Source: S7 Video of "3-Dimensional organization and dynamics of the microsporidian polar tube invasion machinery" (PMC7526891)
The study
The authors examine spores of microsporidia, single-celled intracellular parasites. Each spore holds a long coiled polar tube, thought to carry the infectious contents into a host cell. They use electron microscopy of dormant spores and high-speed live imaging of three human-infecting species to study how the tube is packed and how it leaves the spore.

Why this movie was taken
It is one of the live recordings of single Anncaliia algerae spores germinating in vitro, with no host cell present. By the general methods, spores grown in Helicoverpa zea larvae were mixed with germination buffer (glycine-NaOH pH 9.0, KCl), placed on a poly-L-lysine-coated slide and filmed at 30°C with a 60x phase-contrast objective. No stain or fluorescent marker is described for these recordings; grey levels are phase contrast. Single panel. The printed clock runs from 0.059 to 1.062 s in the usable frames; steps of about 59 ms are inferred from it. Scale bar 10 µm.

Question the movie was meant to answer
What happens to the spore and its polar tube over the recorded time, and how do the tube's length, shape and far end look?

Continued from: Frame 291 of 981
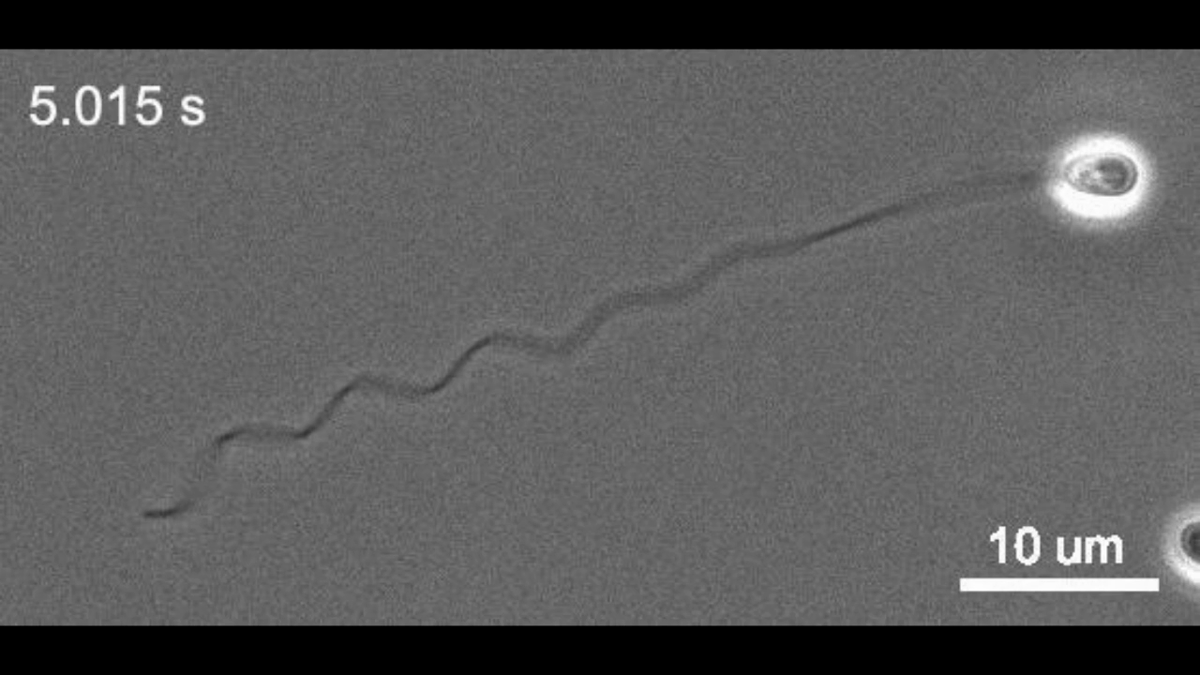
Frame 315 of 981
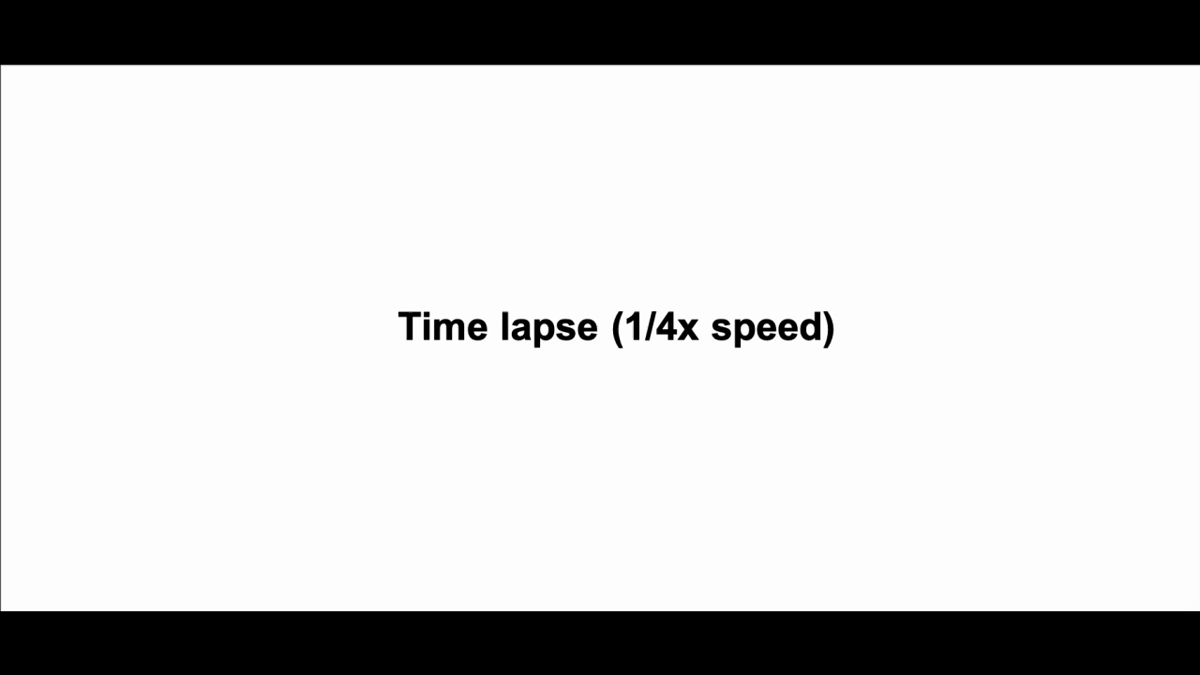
The spore and its polar tube are not visible here: a title card announces a quarter-speed section, so this interval adds no evidence about the biology. The polar tube was last seen at 5.015 s, about 52 µm long and still creeping forward at roughly 2 µm/s. Its tip was narrow, with no sporoplasm emerging, and the spore kept its outline. Neither the tube's final length nor cargo delivery has therefore been shown so far.

The slower section is probably a replay of this same germination, in which case an undischarged spore would mean the clock has restarted, not that the tube has retracted. My speeds come from the printed clock, so they do not depend on playback rate. The slower view could help most with the first few tenths of a second, when the apex gives way and the tube everts fastest.

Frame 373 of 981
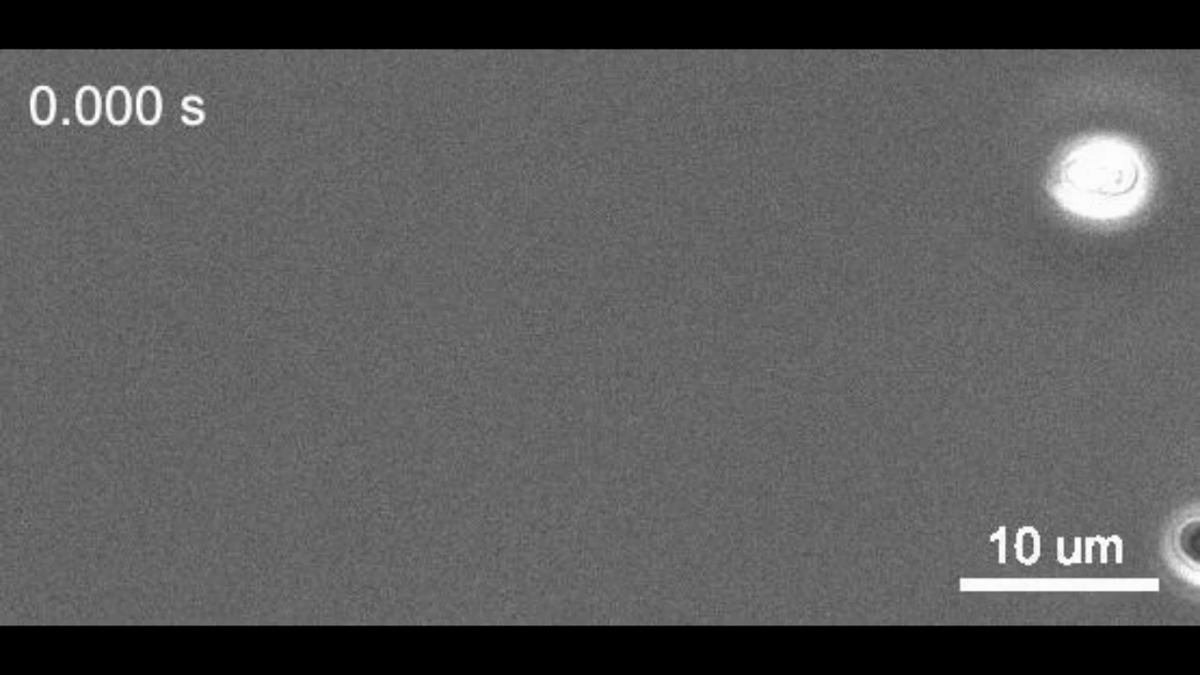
The spore is loaded again only because the clock has restarted at 0.000 s: this is the same germination replayed more slowly, not a tube that has withdrawn. The spore is intensely refractile, as expected of dense contents still sealed behind the wall, and no polar tube crosses the medium.

This moment is one step earlier than the first one I described, and the slight point at the apical end is already there, about 0.12 s before the first visible tube. The point is therefore unlikely to be the wall giving way: through the whole firing seen so far it kept the same place and shape, and the tube left the spore about 0.6 µm to one side of it. It is probably part of the spore's resting outline or its bright optical halo. No structural sign of the coming discharge is visible here, so the opening of the apex is either too small to see or too quick for the 59 ms steps.

The curved line sweeping around the rear of the spore could be packed tube coils, but saturation leaves that uncertain.

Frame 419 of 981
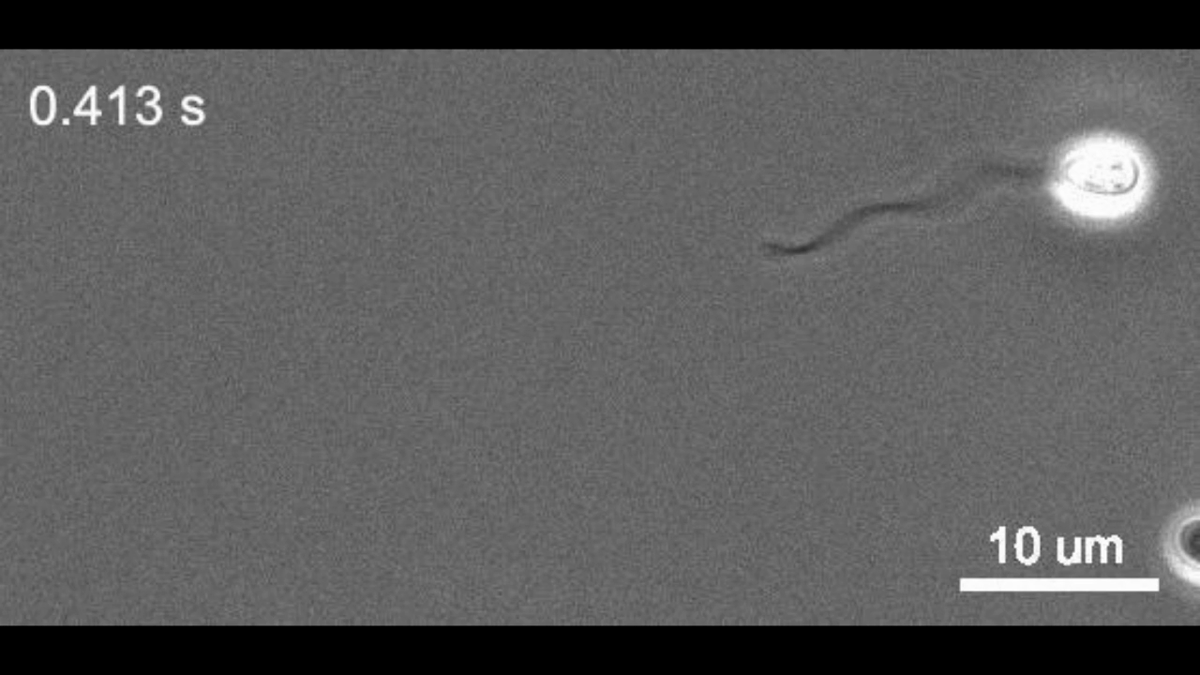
The spore repeats its first 0.413 s of germination in the slower replay, which confirms the earlier sequence and sharpens the onset. The apex opens and the tube emerges within a single step: none is visible at 0.059 s, yet about 2.5–3 µm is out by 0.118 s, so the tube starts at roughly 45 µm/s or faster. My earlier "advances little at first" therefore fits only the following step, when the faint tip may be leaving focus. The tube then fires at about 60–70 µm/s until 0.295 s and slows to roughly 35 µm/s, again reaching about 15 µm while its older bends hold their places, as eversion predicts.

Inside the spore, dark specks appear, but the curved line around the rear persists and becomes more complete. That does not favour reading it as a coil being paid out: it could be coil still waiting, or the boundary of the contents inside the wall. The spore has not visibly shrunk, so the early burst needs no obvious collapse of the wall.

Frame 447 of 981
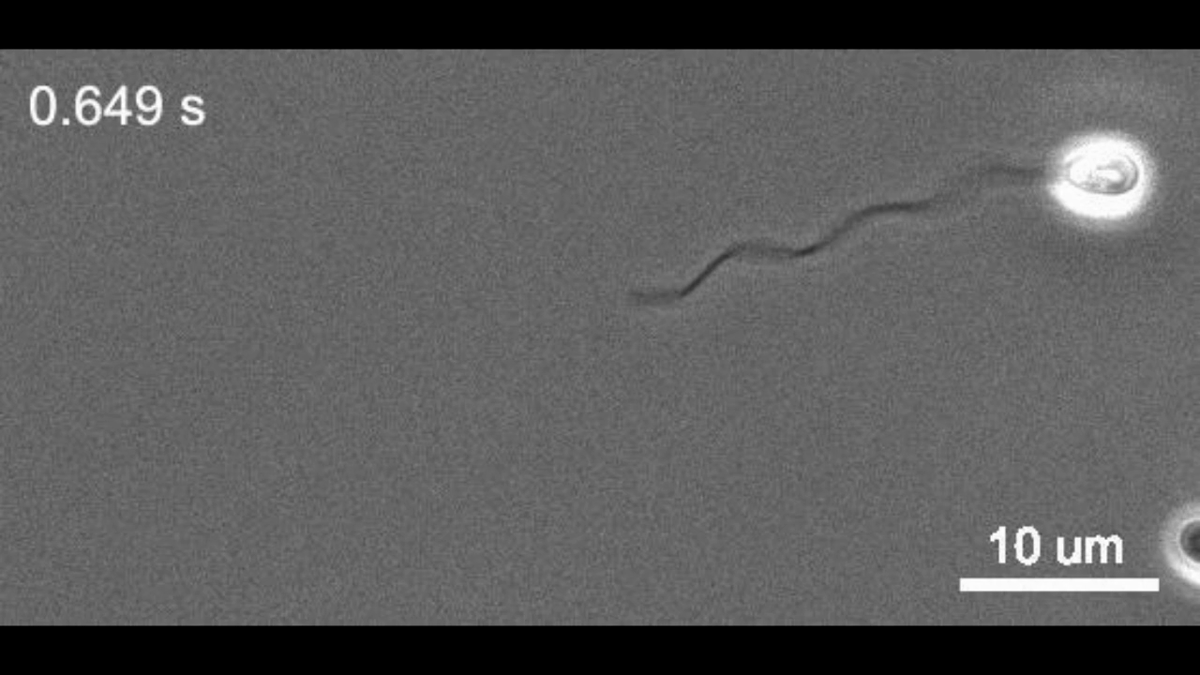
The polar tube repeats the same stretch of eversion in the replay, lengthening from about 15 to 22 µm at an average near 32 µm/s. The advance is roughly 30–37 µm/s until 0.531 s, drops to about 15 µm/s for one step, then rises to about 45 µm/s. The last two steps together average about 30 µm/s, so a steadily everting tip that was briefly too faint to see explains the dip as well as a real catch and release would.

The tip turns downward, then flattens again, while each bend behind it stays put and the spore does not recoil, which again favours new tube being added at the tip.

Inside the spore, the dark specks give way to a grey rear zone around a bright patch, so contents are reorganising as tube leaves. The line around the rear persists throughout, which makes the boundary of the contents, rather than a coil being spent, the likelier reading. No sporoplasm shows at the tip.

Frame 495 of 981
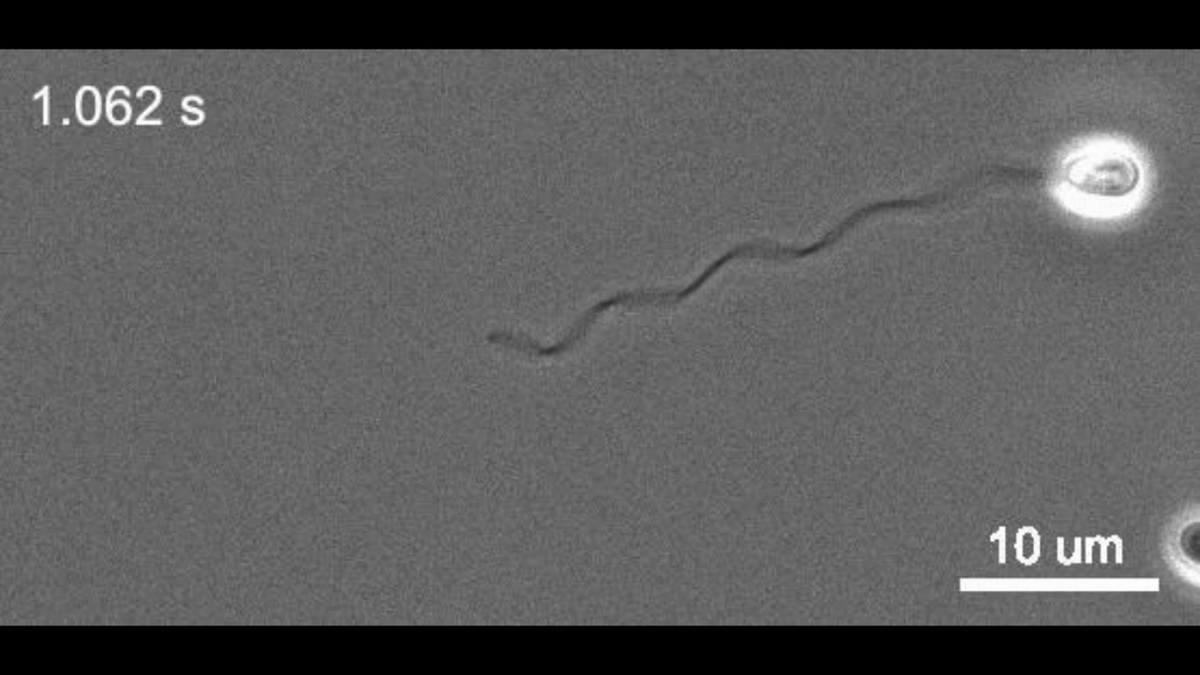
The polar tube repeats its move from the fast burst into a slower phase, gaining nearly 8 µm in 0.413 s, about 19 µm/s, to reach some 30 µm. Within this interval the tip shows no clear further slowing: it averages about 20 µm/s both from 0.708 to 0.944 s and from 0.944 to 1.062 s. The drop from about 30 µm/s therefore falls near 0.65 s and the new rate then roughly holds, so drive and resistance probably change little here. The jump after 0.826 s spans two clock steps and is not a surge.

The descending tip is faint at 0.826 s, and that stretch is dark by 0.944 s, after which new tube turns through a trough. Focus or motion blur could explain this, as could contents filling newly everted tube. Older bends stay in place.

Inside the spore, the bright patch breaks up into grey while the line around the rear and the bright apical end persist. No sporoplasm appears at the tip.

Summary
The *Anncaliia algerae* spore is a walled, single-use injector. In the usual model, rising osmotic pressure opens its apex and a coiled polar tube turns inside out, giving the infectious sporoplasm a path into a host. Here the spore fires with no host cell present, and the authors' title calls the event an incomplete germination: the tube comes out, but no cargo follows.

The spore is loaded and refractile at 0.000–0.059 s, and 2.5–3 µm of tube is out by 0.118 s. The tube peaks near 60–70 µm/s until 0.295 s, then slows. It reaches about 15 µm at 0.413 s, 30 µm at 1.062 s, 35 µm at 1.416 s, 48 µm at 3.717 s and 52 µm at 5.015 s, when it still creeps at about 2 µm/s. Falling pressure or growing friction could explain the slowing.

The authors' movie of a completed *A. algerae* germination (S3 Video) makes the failure clear. That tube holds roughly 110 µm/s, reaches about 95 µm by 1.2 s, and a round body sits at its tip by about 2.1 s, with the spore dark and apparently emptied. Here the tube is about half as long after four times the time, and bright material remains at the spore's apical end.

The tube takes a wavy, probably helical form. The contents turn grey, starting at the rear, while the wall keeps its outline. The quarter-speed section replays the same event to the same last image at 5.015 s and adds no second event.

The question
The spore discharges a tube about ten spore lengths long, more than half of it within the first 1.1 s, without visibly shrinking (frames 145–291; replay from 373). Bends repeat every 7 µm or so. The distal ones hold their places as the far end advances (frames 163–291), while the stretch beside the spore straightens from about 1.2 s and the straightening spreads outward to the second bend. The far end stays narrow, often hooked or faint, and looks blunter from 4.248 s (frame 279). No sporoplasm emerges through 5.015 s (frame 291). Whether the tube later stopped or delivered cargo is not shown, because it is still advancing when last seen; the title says germination was not completed.

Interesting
1. Bends stay in place as the far end grows: distal bends shift by no more than about 0.5 µm, toward the spore, while the tip advances many micrometres. This fits eversion at the tip, but a helical tube screwing forward along its own path would look similar. I am confident of the pattern, moderately of eversion. Tracking beads or antibody marks on emerged tube would decide: marks should stay put under eversion and move outward under pushing.

2. Speed falls about thirtyfold here, whereas the completed event keeps its speed to well beyond this length. Extra length alone therefore need not slow a tube this much; early loss of pressure or a jam of cargo or coil inside are likelier, though neither is seen. Incomplete firing is not unique: in *Vairimorpha necatrix*, 9% of monitored germinations ejected no sporoplasm and their tubes did not shorten (PMC10931468). Filming many spores while varying external osmolarity and viscosity separately could show what separates the two outcomes.

3. The contents lose refractility from the rear toward the apex, yet only partly: the apical end stays brighter than the medium at 5 s, while the completed spore turns darker than the medium. Water entry, a swelling posterior vacuole or contents moving into the tube could each do this. I am confident of the darkening, less so that the bright remainder is stranded cargo. A nuclear dye, used by the authors in successful firings, would show whether the nuclei ever leave this kind of spore.

